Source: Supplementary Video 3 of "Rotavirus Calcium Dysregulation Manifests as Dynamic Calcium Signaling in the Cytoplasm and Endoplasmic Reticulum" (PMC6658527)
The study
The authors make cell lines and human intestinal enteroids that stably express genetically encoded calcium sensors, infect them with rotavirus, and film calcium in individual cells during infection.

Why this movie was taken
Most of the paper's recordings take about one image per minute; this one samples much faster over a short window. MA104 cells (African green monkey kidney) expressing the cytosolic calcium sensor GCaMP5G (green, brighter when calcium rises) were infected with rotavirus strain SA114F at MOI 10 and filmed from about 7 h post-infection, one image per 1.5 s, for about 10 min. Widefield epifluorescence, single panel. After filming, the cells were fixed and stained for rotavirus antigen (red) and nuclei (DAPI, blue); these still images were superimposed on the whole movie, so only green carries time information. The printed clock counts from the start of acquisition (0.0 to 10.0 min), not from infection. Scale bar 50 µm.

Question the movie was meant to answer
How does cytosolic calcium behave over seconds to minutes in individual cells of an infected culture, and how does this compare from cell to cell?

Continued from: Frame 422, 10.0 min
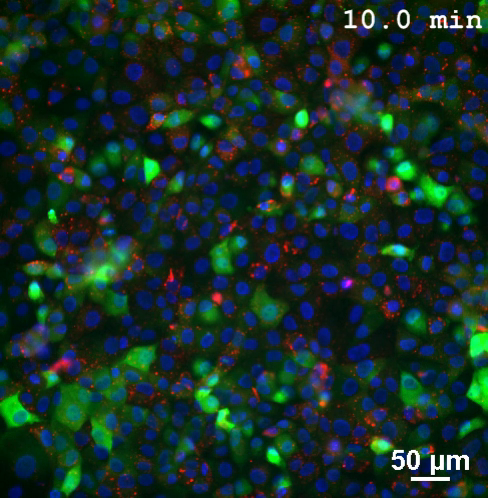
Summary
In resting MA104 cells, SERCA and plasma-membrane pumps keep cytosolic calcium low. Other work shows that rotavirus NSP4 leaks calcium from the ER and provokes entry from outside. About 7 h into infection, most cells here fire repeated calcium pulses, the strong ones rising within about 3 s and clearing in 5 to 20 s. A cell just below a small antigen-rich body, for example, is intense at 0.0 and 4.7 min and dim at 2.4 and 10.0. A minority instead step up and stay raised for one to eight minutes, starting at 2.0, 2.6, 4.2, 5.9, 8.2 and 8.8 min.

From 0.5 min, pulses spread between neighbours in sequence, at 10 to 15 µm/s in the clearest case (2.4 min), which fits a released messenger. The lower-left patch fired, recovered and restarted at intervals of about half a minute to nearly two minutes. Waves crossed the right-hand chain (about 8 µm/s) and the cells around the antigen-rich body near 4.7 min. Activity ebbed near 6.2 min, resumed, and continued at 10.0. Calcium source, messenger and NSP4's role were not tested.

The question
This movie answers the question clearly for time course and cell-to-cell differences, but not for what causes them. Most active cells make separate, repeated pulses: cells bright at 0.0 min are dim at 2.4, and several are bright again at 4.7, 8.1 or 10.0. Neighbours fire out of phase and often in order (0.5, 2.4, 4.7, 9.0 min). Pulses last about 5 to 35 s, while at least seven cells show sustained elevation. Strength also varies, though sensor expression contributes. End-point antigen is only weakly related to pulse number and not to pulse length. This movie has no uninfected cells, but in the paper's once-a-minute companion (Supplementary Video 2) the mock culture barely changes while this same field fires throughout, so the activity goes with infection. Which infected cells start waves remains unknown.

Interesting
The lower-left patch behaves like an excitable tissue with a favoured but not exclusive starter: one cell leads at 2.2, 4.2 and 6.7 min, others at 3.1, 5.3 and 8.1. I am fairly confident of the starters, less so of the mechanism. In other work, ADP acting on P2Y1 and then IP3 receptors carries rotavirus-induced waves (PMC10790754). Apyrase, P2Y1 blockers, gap-junction blockers or perfusion during filming would test it here.

A wave passed around a dark cell at 5.9 min. That cell had fired strongly at 5.4, so it was probably refractory rather than unable to respond; confidence is moderate. Paired ADP puffs at varied intervals with ER calcium imaging would separate receptor desensitisation from store depletion.

The cells that switch from pulsing to a sustained rise may be further along in infection, or failing to clear calcium; I am confident of the switch, not the reason. A live viral reporter with removal of external calcium would test both.

Several compact cells stay bright in all frames, some at the display ceiling, and steady bright cells also occur in the mock culture, which favours high sensor level or non-viral damage. Ionomycin and EGTA calibration with a viability dye would decide. The antigen-rich body pulses in step with the cell on its right in nearly every one of that cell's pulses, so it may be part of that cell; confocal imaging could show this.

